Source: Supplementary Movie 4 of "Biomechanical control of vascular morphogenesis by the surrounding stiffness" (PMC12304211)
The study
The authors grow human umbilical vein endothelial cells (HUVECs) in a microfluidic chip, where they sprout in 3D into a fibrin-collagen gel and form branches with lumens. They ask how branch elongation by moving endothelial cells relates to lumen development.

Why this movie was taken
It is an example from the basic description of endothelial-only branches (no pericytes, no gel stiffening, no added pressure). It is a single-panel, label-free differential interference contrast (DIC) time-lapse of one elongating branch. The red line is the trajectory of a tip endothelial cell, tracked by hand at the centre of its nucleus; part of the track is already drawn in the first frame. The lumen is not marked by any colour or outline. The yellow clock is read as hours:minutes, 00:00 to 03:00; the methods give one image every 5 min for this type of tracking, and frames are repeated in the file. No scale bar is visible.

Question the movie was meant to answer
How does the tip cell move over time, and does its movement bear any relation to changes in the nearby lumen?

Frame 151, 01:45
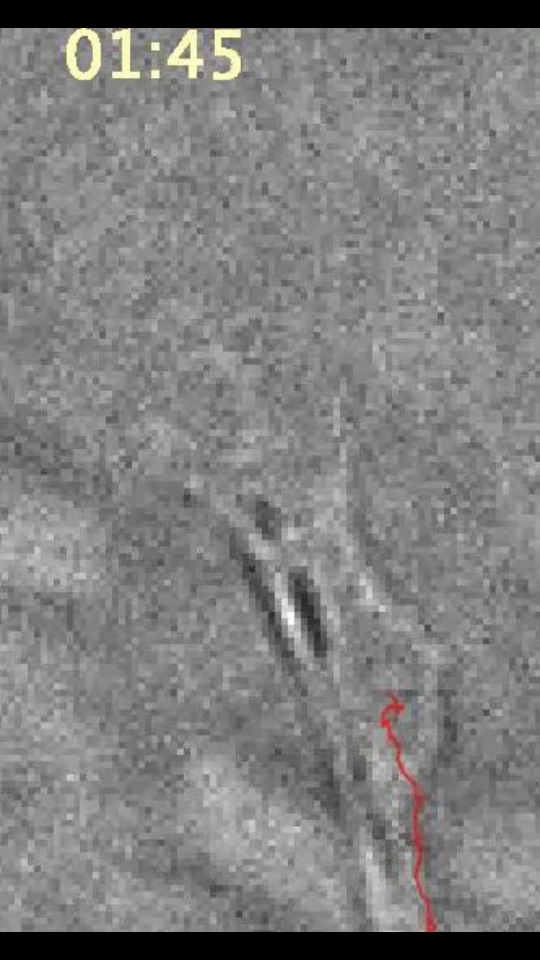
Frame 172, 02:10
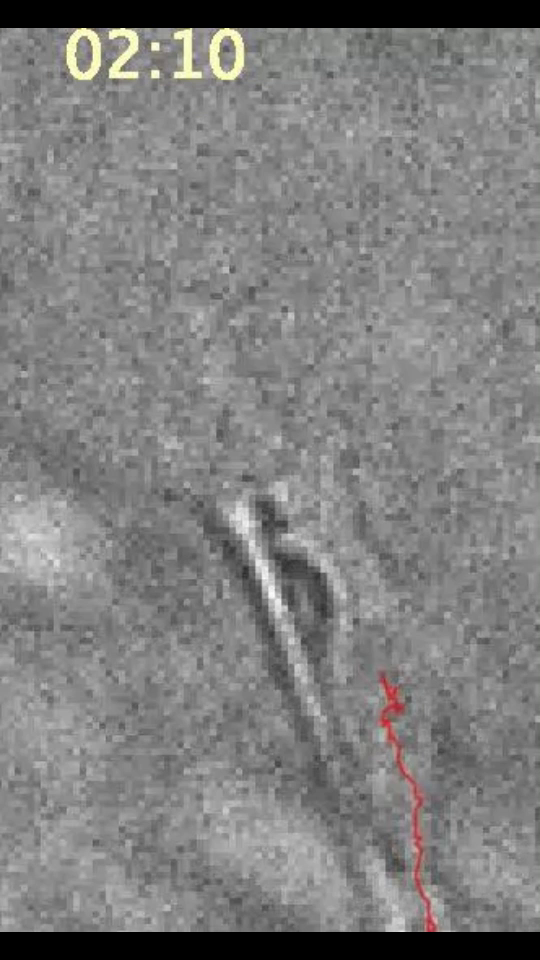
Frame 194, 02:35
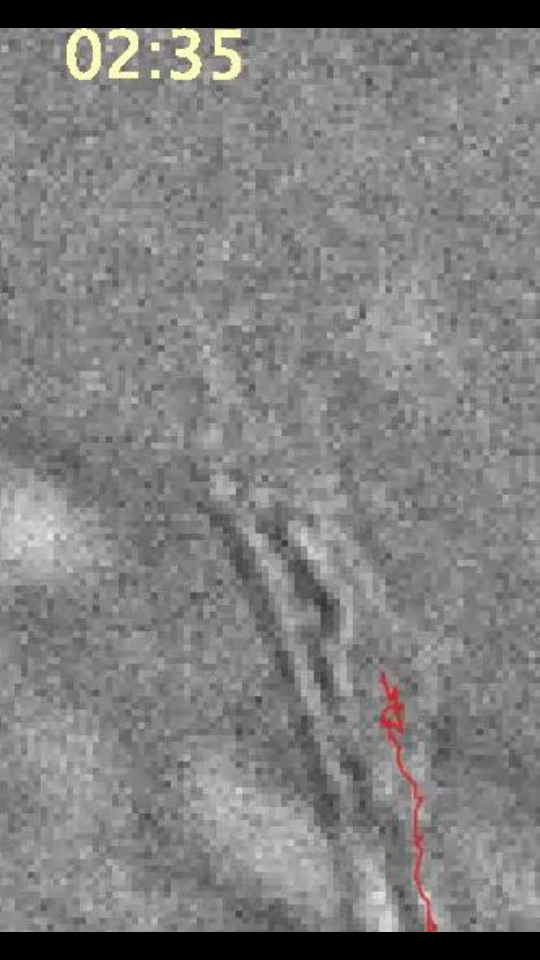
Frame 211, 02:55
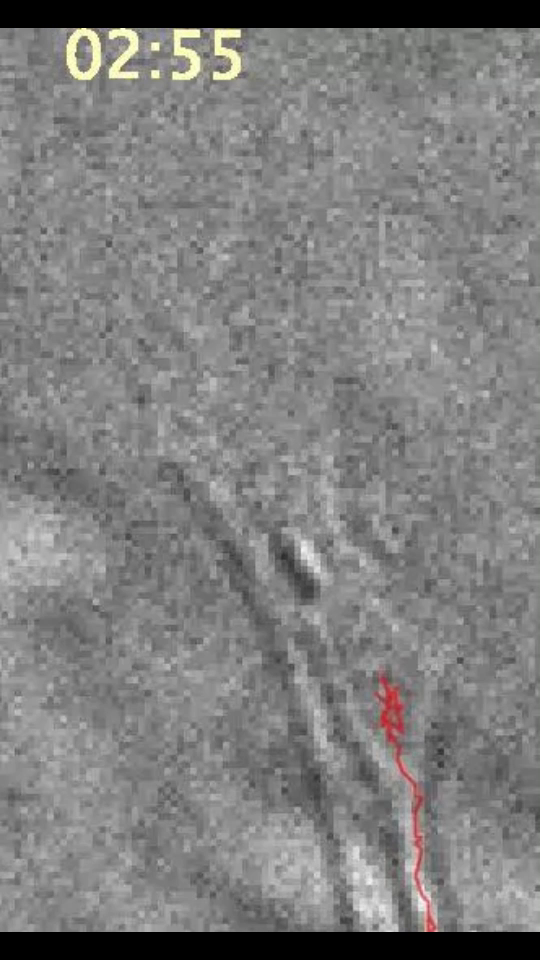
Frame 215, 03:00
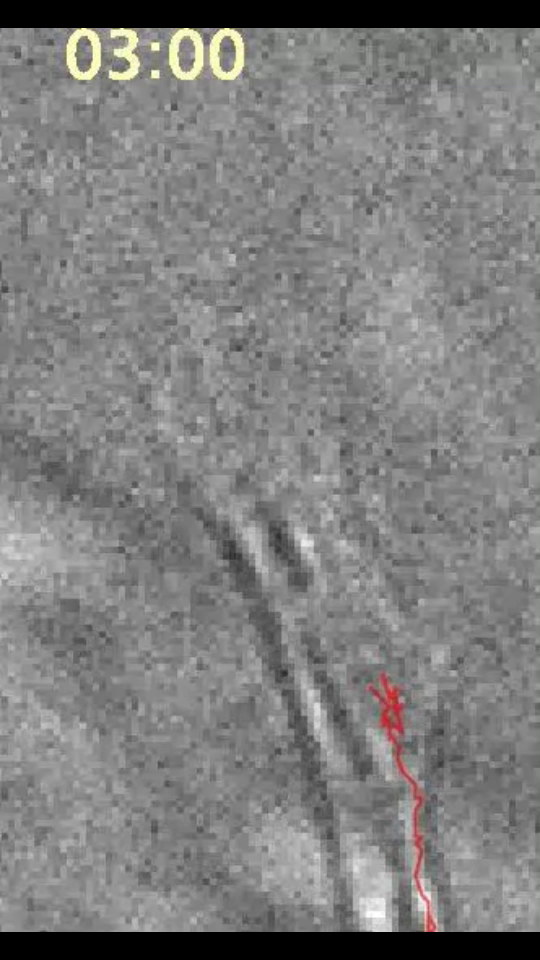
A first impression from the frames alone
A pocket appears ahead of the tip nucleus with no visible link to the trailing lumen. Seen: a narrow spindle emerges at 01:35, sharpens by 01:45, rounds out by 02:10, develops a constriction from 02:25 and is in two pieces by 02:45. It starts as an isolated structure on the front side of the nucleus, and no continuous clear space joins it to the compartment at the branch base. Known: lumens are usually described as opening behind the tip, although isolated vacuoles or spaces can form and later fuse. Inference: if it is fluid, the tip cell may be making an intracellular space or a local junctional space in its own leading part, so lumen could begin ahead of the nucleus rather than arrive from behind. Unlabelled DIC in one plane cannot exclude a second cell, overlapping margins or a connection out of plane.

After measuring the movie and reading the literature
Hollow pocket ahead of leading cell, already reported
In one filmed human vessel sprout, a hollow-looking pocket opens in front of the leading cell's nucleus, swells and then shrinks; the authors already report this as one of their two ways of making a vessel lumen.

Does a hollow space open ahead of the tip cell's nucleus, separate from the lumen behind? In this one branch (1 of 1), yes as a visible structure; its fluid content and cause are untested, because the file has no label and one plane.

Movie 4 holds 37 distinct images at 5 min intervals. Straightened along the branch, no spindle is visible at 01:30; at 01:35 a thin one appears, closed at both ends. Its dark face grows from 1091 px at 01:40 to about 2800 px at 02:10-02:25, against at most 42 px for false regions in empty gel. It starts ahead of the nuclear track tip and by 02:20 reaches nucleus level. It breaks into two pieces at 02:35, ten minutes earlier than the first reader said, and shrinks.

Some measurements weaken the 'no link' part. Small dark fragments lie behind the pocket, and at 03:00 the gap to one is only 8 px. The left neighbour lost more than half its contrast between 00:45 and 01:50, so a local focus shift is possible, though empty gel stayed flat. Drift after 105 min could not be measured.

The best reading is a distal luminal compartment, vacuole-like, that inflates and partly deflates (about 78%). A connected lumen crossing the plane, or a second cell, remains possible. Whether the space lies inside one cell or between two cannot be told.

One of five other movies, Movie 3, shows isolated pockets near the tip that later join. The sampled frames of Movies 2, 5, 6 and 7 show no fresh isolated pocket.

The paper already reports this. The movie is captioned as lumen development by Distal-to-Proximal fusion. The Results describe a large vacuole-like structure arising around the tip and then connecting to the existing lumen, 9 times in 8 branches, with unconnected ICAM-2-positive structures in 11% of mouse retinal tips. Fig. 1f is this very movie: arrowheads mark the pocket, and its area rises after about 90 min, peaks at about 130-140 min and falls. That lumen can start near the tip, distal to the nucleus, is therefore the authors' own result; the intracellular version is untested.

Isolated pockets that join later are also described in zebrafish (PMC8380458), and vacuoles that grow, shrink and disappear in a model paper (PMC3899873).

What is left is small: the pocket pinches and shrinks with no clear join, though filed under 'fusion'. With one example and a possible thin link, this is only a suggestion.

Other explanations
1. A connected lumen passing through the focal plane (about 14%). For: single plane; left-neighbour contrast fell by more than half from 00:45 to 01:50; the pocket reaches back to nucleus level, and small fragments lie behind it, with a gap of only 8 px at 03:00. Against: onset is a closed spindle with both ends resolved; empty-gel contrast is flat; the neighbour's fall began about 45 min before the pocket appeared. 2. A second cell's nucleus or body, or overlapping margins (about 8%). For: an oval outline in DIC can be a nucleus; Movie 6 has an oval body inside a branch. Against: the shape goes from spindle to oval to two pieces within 60 min, and the authors traced it as lumen. Within the main reading, intracellular vacuole versus extracellular junctional space cannot be told; PMC8380458 needed microangiography and VE-cadherin to separate these.

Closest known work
Nearest: PMC12304211 (opened; source paper): same movie and structure, named and measured. What is left is only the pinch into two pieces and the lack of a clear join in this one example. PMC8380458 (opened passages, Rasip1 zebrafish): isolated luminal pockets near tip cells form locally and join the lumen later, intracellular in mutants and junctional in wild type; differs in being in vivo, at anastomosis sites and labelled. PMC3899873 (opened passages, model paper): endothelial vacuoles 'continuously fuse together, grow, shrink and disappear'; differs in not showing a pocket ahead of a tracked tip nucleus. PMC4610218 (opened passages, zebrafish): unicellular lumens form by invagination, are impeded by the nucleus, collapse and re-inflate; differs in being a connected lumen. PMC11550478 (abstract only): de novo lumen initiated from junctions in zebrafish.

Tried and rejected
A noise artefact was rejected (null regions at most 42 px against 1000-2800 px). A movie-wide contrast change was judged unlikely because empty gel stayed flat; a local z shift was not excluded, since the left neighbour's contrast fell from 32.7 to 13.3 before and during onset. Registration on that neighbour gave shifts under 0.5 px to 105 min but unreliable values later (a jump to -124 px at 125 min, then 5-7 px), so drift after 105 min is not measured. Positive control: a bright-interior segmentation in Movie 3 gave separate pockets (frame 101: 675 px at y 273-331 and 411 px at y 353-405) that became one component at frame 111 (993 px, y 286-411), so a join can be detected there; resolution and contrast polarity differ, so it does not prove that a join would be seen in Movie 4.

